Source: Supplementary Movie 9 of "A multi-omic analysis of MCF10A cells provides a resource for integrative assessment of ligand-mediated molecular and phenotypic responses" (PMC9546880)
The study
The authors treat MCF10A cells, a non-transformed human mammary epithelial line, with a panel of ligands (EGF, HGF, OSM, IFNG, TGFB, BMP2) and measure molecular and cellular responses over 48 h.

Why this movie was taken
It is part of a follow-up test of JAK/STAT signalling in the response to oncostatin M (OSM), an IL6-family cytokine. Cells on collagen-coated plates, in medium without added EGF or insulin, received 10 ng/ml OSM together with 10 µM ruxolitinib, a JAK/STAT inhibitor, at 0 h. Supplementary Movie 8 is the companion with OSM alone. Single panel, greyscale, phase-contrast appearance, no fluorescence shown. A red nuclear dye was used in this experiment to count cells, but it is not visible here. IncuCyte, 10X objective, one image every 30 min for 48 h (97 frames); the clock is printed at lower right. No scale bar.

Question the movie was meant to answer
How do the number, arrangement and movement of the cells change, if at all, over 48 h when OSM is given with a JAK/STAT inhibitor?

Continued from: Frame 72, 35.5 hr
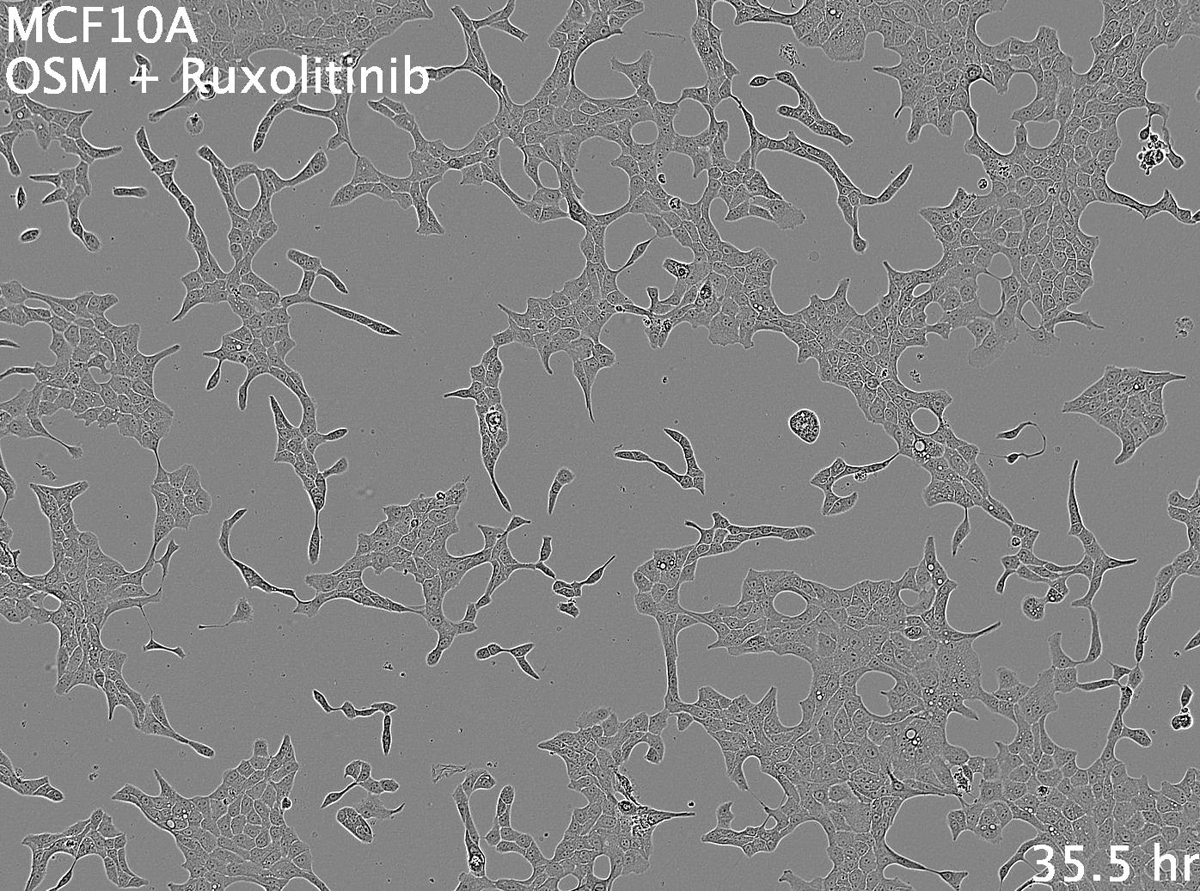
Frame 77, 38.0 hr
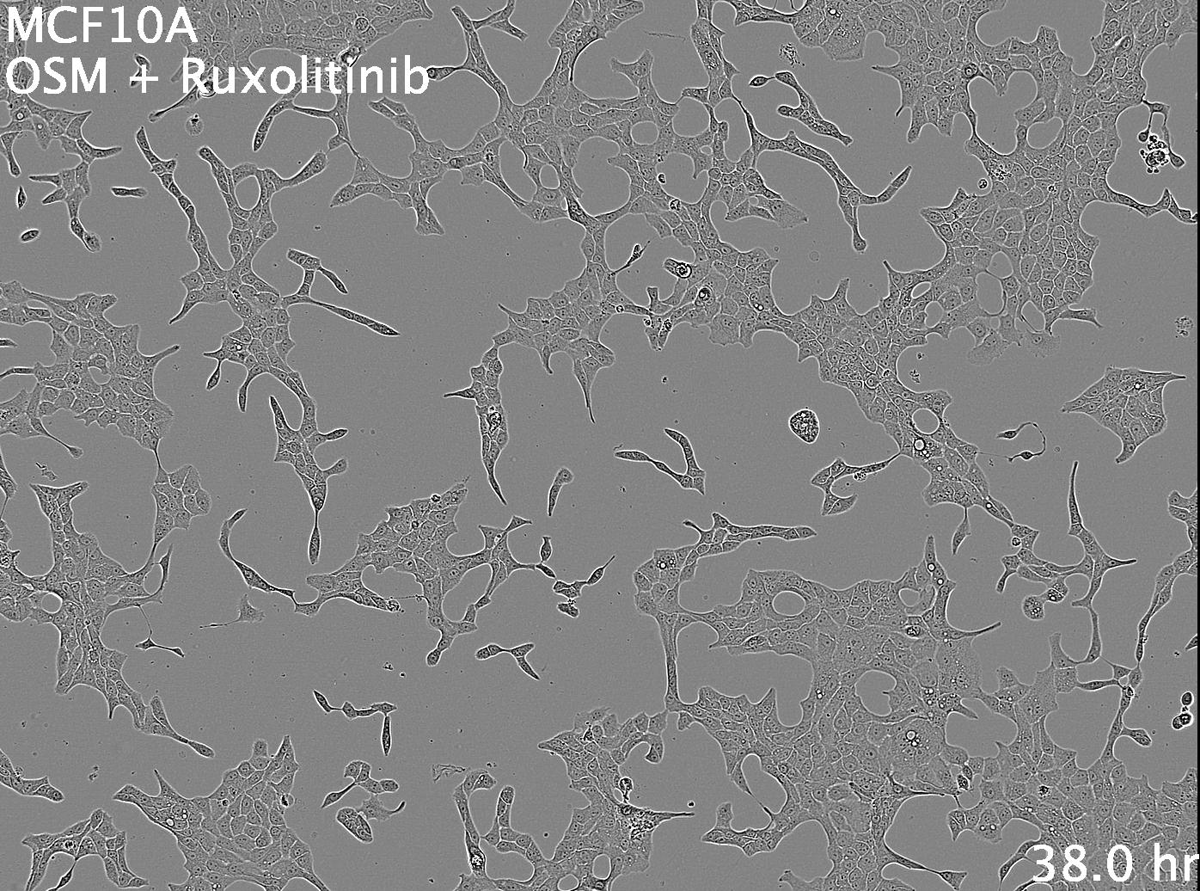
The MCF10A network remains almost fixed for another 2.5 hours. The right-hand island and the long cords keep their shapes, and neither compaction nor scattering develops with ruxolitinib present. The lower edge of the upper-right sheet is the exception: by 38 h small pores have opened between its lamella-bearing cells, so contacts there are beginning to give way while the cells stay attached.

The tethered pair beside the island still bends its fine thread into a wide loop. Its upper cell shortens from a spindle to a smaller body by about 37 h while its partner stays compact, so the respreading I suggested at 35.5 h did not continue. Contraction of the cell body around lasting adhesions or a membrane bridge would explain this.

At the far-right edge, a cell beside the bright clump changes from a spindle to a smooth, rounded body by 37 h and stays rounded to 38 h without dividing or fragmenting. Temporary retraction, loss of adhesion before death and a delayed division all remain possible. At least two other cells round up and flatten at about 36.5 h, probably dividing, but such roundings are now rare. Granular material persists in the bottom central colony, suggesting that dead-cell remnants are cleared slowly.

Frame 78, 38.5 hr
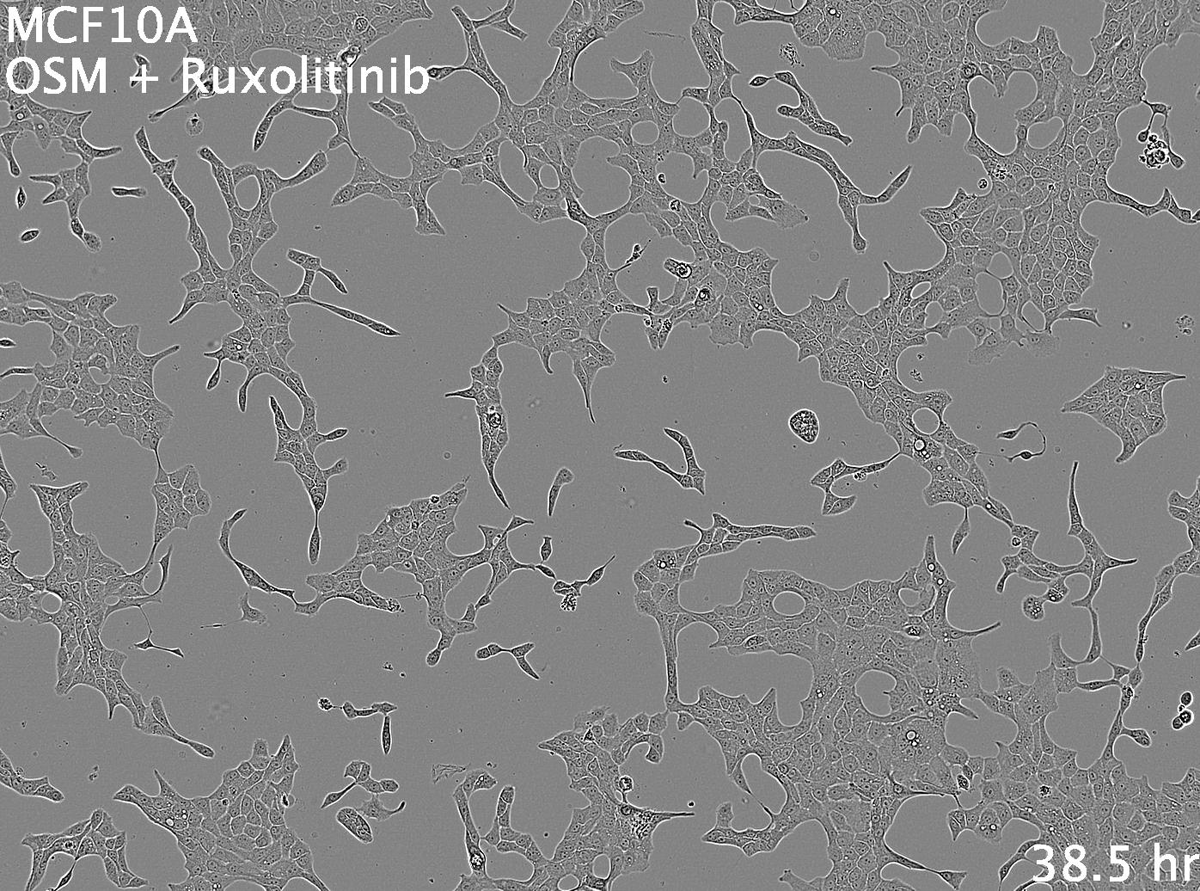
The MCF10A network as a whole holds still for another half hour, but small groups at its fringes lose cells. Under the short branched chain beside the bottom-left end of the central open space, just below a small isolated spindle, a dense, smooth cell that hung beside the chain gives way to a cluster of beaded, granular bodies while the chain's own cells stay attached. This suggests apoptotic blebbing and fragmentation, which can unfold within 30 min.

In a separate small chain farther down, the spindle-shaped end cell also collapses into a compact, beaded body that trails a fine process. The beading favours early apoptosis over mitosis or simple contraction. At the far-right edge, the cell that rounded by 37 h is still round and intact.

The right-hand island, sheet holes and looped pair with its tether barely change. Losses in small, exposed groups could reflect weaker contact-dependent survival signals, though I am guessing, and death was also seen inside sheets. Neither compaction nor scattering appears with ruxolitinib.

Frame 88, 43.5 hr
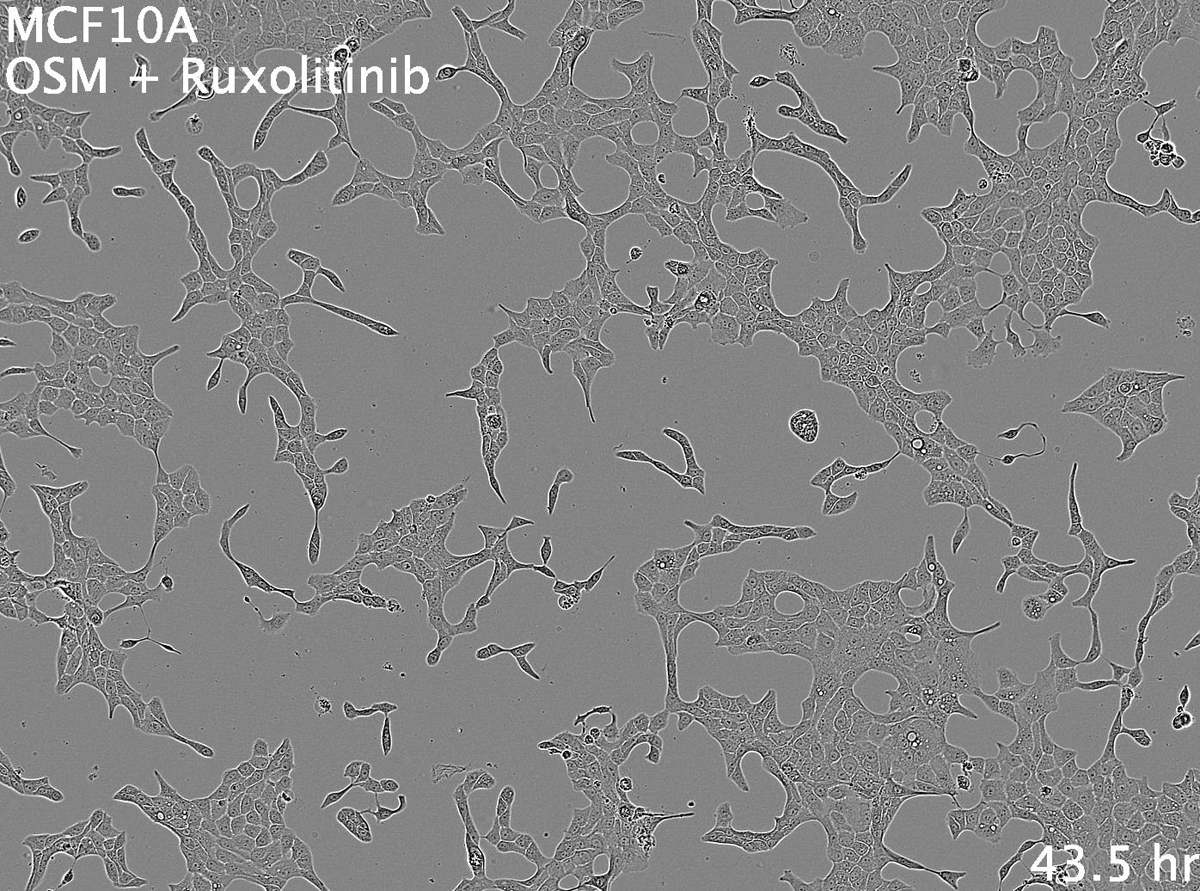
The MCF10A network keeps its main layout, but its weak margins now come apart. Along the lower edge of the upper-right sheet, where pores had opened by 38 h, cells that shared broad, thin lamellae draw in and split into separate fingers from about 41 h, and the gaps between them open to the outside. Contractility or failing lamellar adhesion has probably outweighed protrusion there, so the balance I described at 35.5 h did not last at this edge. Each finger stays joined at its base, so this is local retraction rather than scattering.

Death also continues. The upper-left part of the bottom central colony erodes into rounded, beaded bodies, and granular fragments appear at the upper end of the long forked cord by about 42.5 h, suggesting apoptosis. A dense, rounded cell in the neck of the upper-right sheet becomes doublet-like by 43.5 h; division or death could explain it. At the far-right edge, the rounded cell lengthens again from 39 h, so it had only retracted.

Division has nearly stopped: the only likely cases are single cells in the upper-left cords that round at 41 h and at 43 h and soon flatten. The right-hand island and looped pair barely change. Slow attrition without compaction is therefore the main trend under ruxolitinib, with growth-factor shortage a possible cause.

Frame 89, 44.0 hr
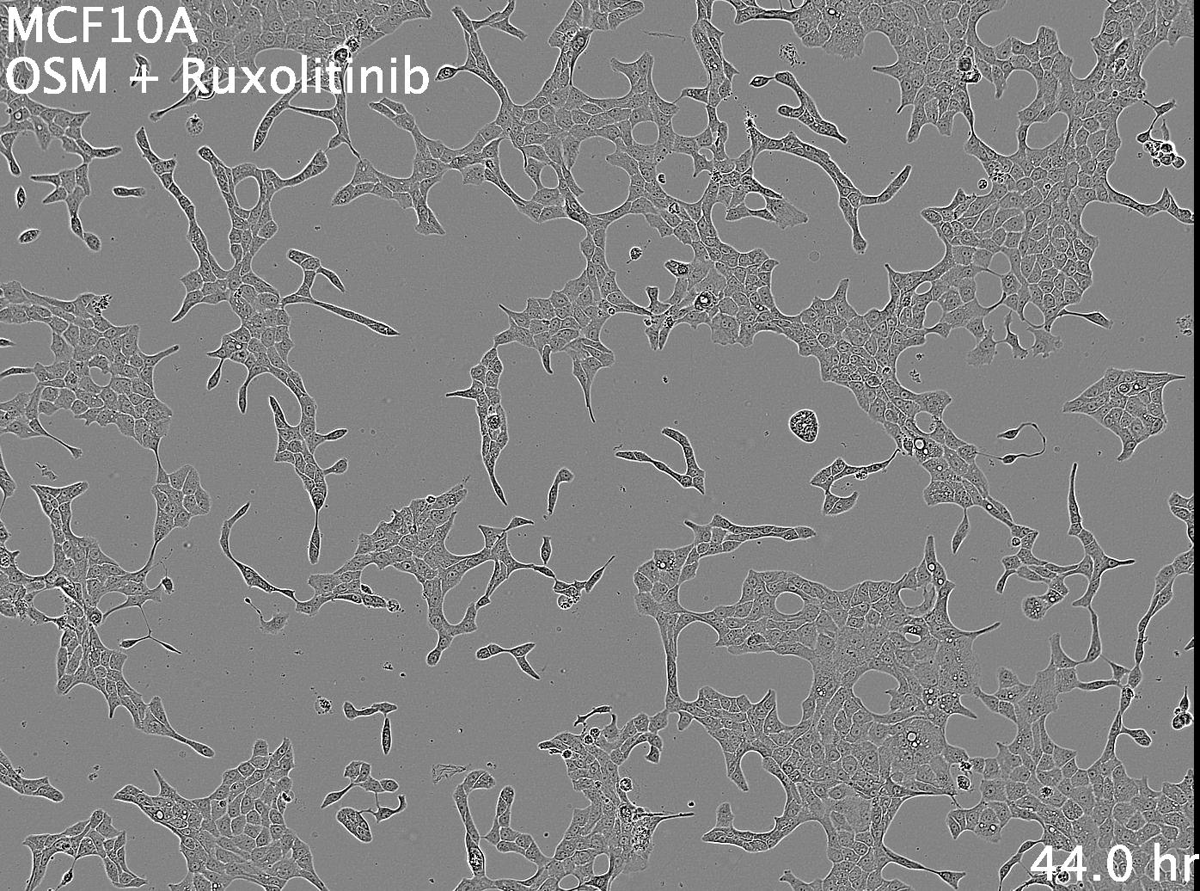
The MCF10A network holds its layout for another half hour while single cells at exposed contacts appear to die. Where the small branched group's thin cord meets the diagonal bridge of cells, a smooth cell edge gives way to dense, beaded bodies, consistent with apoptotic blebbing and fragmentation. The cord still ends in a fine point beside them, so its hold on the bridge may be weakening, but a clear break is not visible. A similar granular patch appears along the top margin of the far-left sheet, where cells had looked flat, probably another dying cell.

The right-hand island, looped pair and retracted fingers of the upper-right sheet barely change. Cells around each loss stay joined, so attrition remains local, without scattering or compaction under ruxolitinib. Whether the inhibitor, growth-factor shortage or ordinary turnover drives these deaths cannot be told here.

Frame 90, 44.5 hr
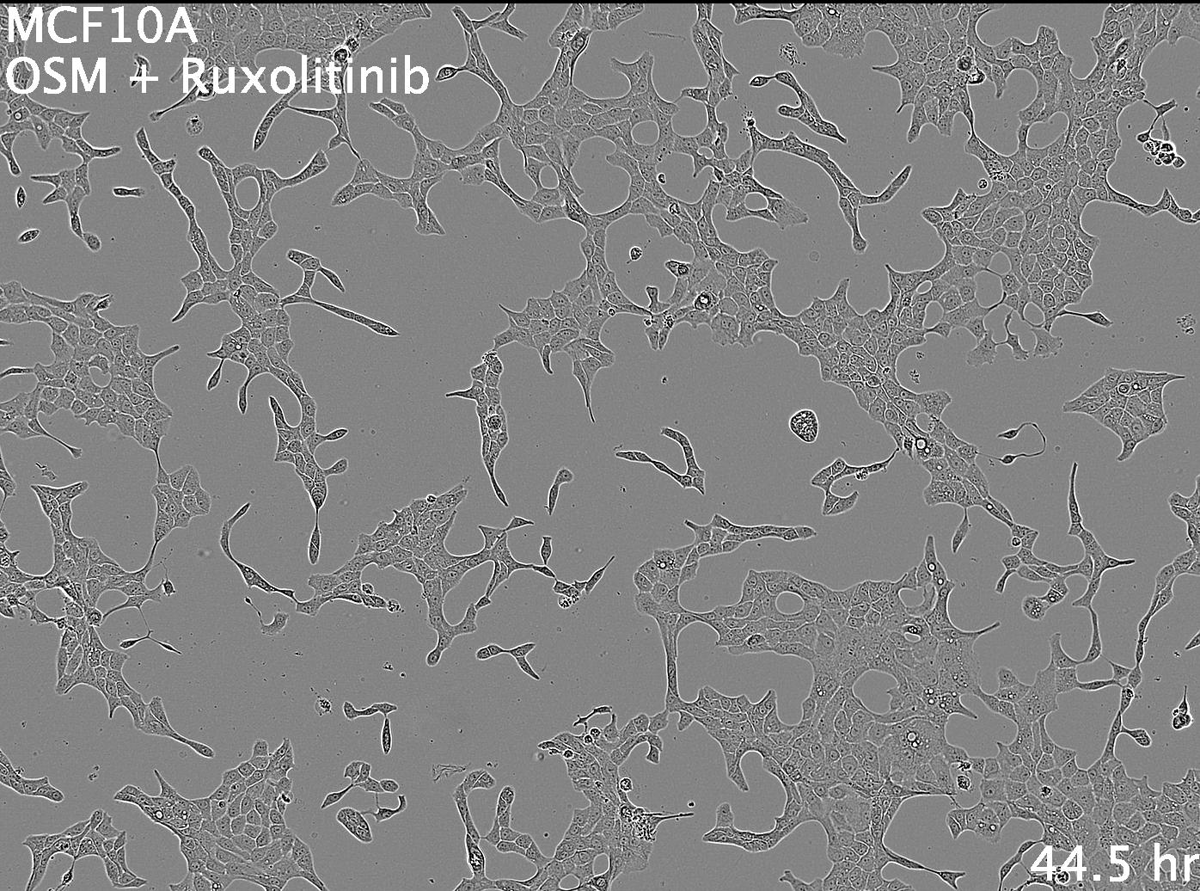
The MCF10A network changes very little over this half hour. The right-hand island, the looped pair with its tether and the fingers along the upper-right sheet's lower edge all keep their positions. The small branched group's cord still ends in a fine point beside the beaded bodies at the diagonal bridge, so that weak contact neither fails nor visibly recovers.

In the lower right of the large sheet, clear, rounded bodies sit inside broad, flat cells whose neighbours remain joined. They have been there for about a day and are probably vacuoles in living cells. They are separate from the granular patch of 35.5 h, which still lies in a small gap nearby, so the reading of a dead cell there stands and its remains have not been cleared in nine hours.

The cells keep the flat, open arrangement they have held for hours, with no late compaction or scattering under ruxolitinib. No clear new division is visible.

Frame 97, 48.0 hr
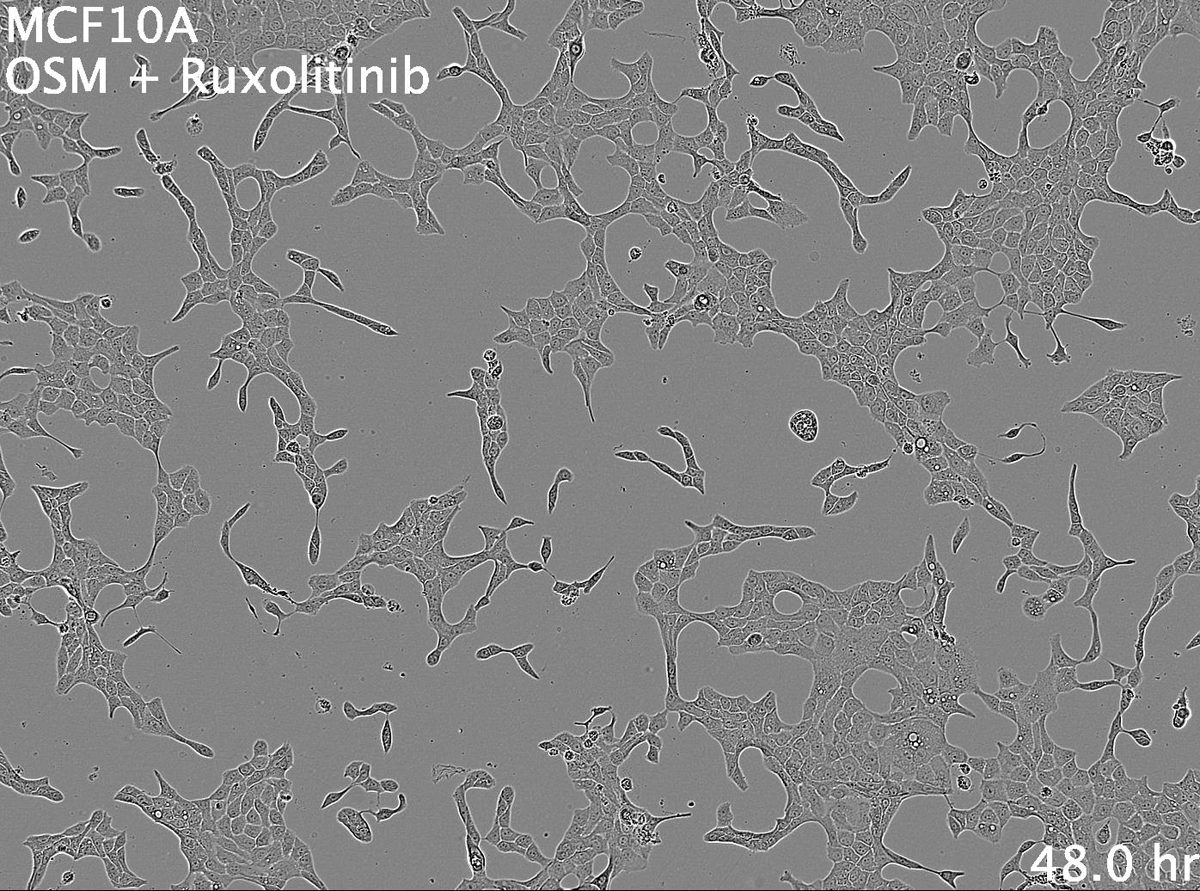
The MCF10A network keeps its layout, but its margins fray and more of its cells die in these last hours. Along the upper-right sheet's lower edge, fingers narrow from about 46 h into cells on thin stalks, one ending in a spread foot by 47.5 h. Actomyosin contraction probably draws in the cell bodies while adhesions hold the tips and junctions hold the bases, so the edge frays without clear detachment.

The long spike on the right of the large sheet, stable for more than a day, disappears at 46.5 h and leaves a line of dense, beaded fragments at its base, so the cell forming it probably died. Beaded bodies also appear along the lower edge of the diagonal bridge from 45.5 h, and the spindle cell that hung below has lost its thread by 48 h. Dense bodies gather in the left-central chain, and one appears beside a hole in the upper-right sheet at 47.5 h. The right-hand island and looped pair persist.

Over 48 h with OSM and ruxolitinib, the cells spread, linked and divided early, slowed by about 20 h, nearly stopped dividing after about 37 h and then lost members. In the OSM-alone companion, cells instead gather into closely packed, smooth-edged sheets and stay more mobile. JAK activity is therefore probably needed for that gathering and sustained movement, but not for the first spreading and division.

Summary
MCF10A cells balance lamellipodial traction on collagen, actomyosin contraction and cadherin junctions. OSM normally signals through OSMR–gp130 and JAKs; ruxolitinib should block the JAK step, though this movie contains no check of that block. From 0 to about 16 h, separate islands, chains and single cells spread, met and joined into a branched network, and the covered area rose by roughly half. Division was frequent, with most visible roundings between about 4 and 16 h, without added EGF or insulin. From 16 to 22 h, contacts were lost about as readily as made: the long central arm let go of the island below at 17–18 h. Most movement had gone by about 20 h and coverage then stayed level. Divisions went on at a lower rate (for example two in one small group at 26.5–28 h) and nearly ceased after about 37 h. Granular, beaded bodies, probably remnants of apoptotic cells, were present from about 8–10 h, and new ones became common after about 38 h. From about 41 h the lower edge of the upper-right sheet drew back into fingers, while most colonies kept the flat, open layout.

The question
Partly answered. The arrangement changes from scattered islands (0 h) to a flat, connected network (16 h) that persists with open spaces to 48 h. The cells neither gather into compact clusters nor scatter wholesale. Movement is clear early, then largely stops by about 20 h, apart from a few new contacts and late edge retraction. Number is the weakest part, because the nuclear dye is not visible. In the isolated right-hand island I count about 20 cells at 10 h, 24 at 22 h and 23 at 48 h, each uncertain by a few cells, so growth was early and modest and then stopped. The OSM-alone companion (Movie 8) behaves differently: its islands take up neighbours and become closely packed, smooth-edged sheets with large clear spaces, its cells rearrange far more throughout, and divisions are still visible late. This supports a need for JAK activity in OSM-driven gathering and sustained motility. It agrees with other work in which OSM drives cohesive cluster migration of MCF10A cells and STAT3 is needed for it (PMC12485869). Untreated and ruxolitinib-only controls are still missing, so drug toxicity is not excluded.

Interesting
First, movement nearly stops by about 20 h while much collagen remains bare, so crowding alone is unlikely to explain it. OSM-alone cells at a similar starting density keep moving, so blocked JAK signalling is a good candidate; exhaustion of serum or self-made factors and matured adhesions could add to it. The slowdown is clear; its cause is a guess. Cell tracking with EGF added at 24 h, or ruxolitinib washed out, would separate these.

Second, the looped pair beside the right-hand island are sisters, born in a mitosis at about 11 h and still joined by a fine thread at 48 h. This could be a stretched junction or a bridge left by incomplete abscission; their shared birth makes a bridge plausible. I am confident of the origin and the link, not its identity. E-cadherin, tubulin and midbody (CEP55) imaging could decide.

Third, division fades before death becomes common: few mitoses follow 37 h, while new beaded bodies appear at many sites after 38 h, in small groups, at margins and inside sheets. Limited survival signalling or drug toxicity could contribute. I am moderately sure that cells die, unsure why, and the edge fraying may be separate. A caspase-3/7 reporter across ruxolitinib doses, with and without OSM, EGF and insulin, would test this.

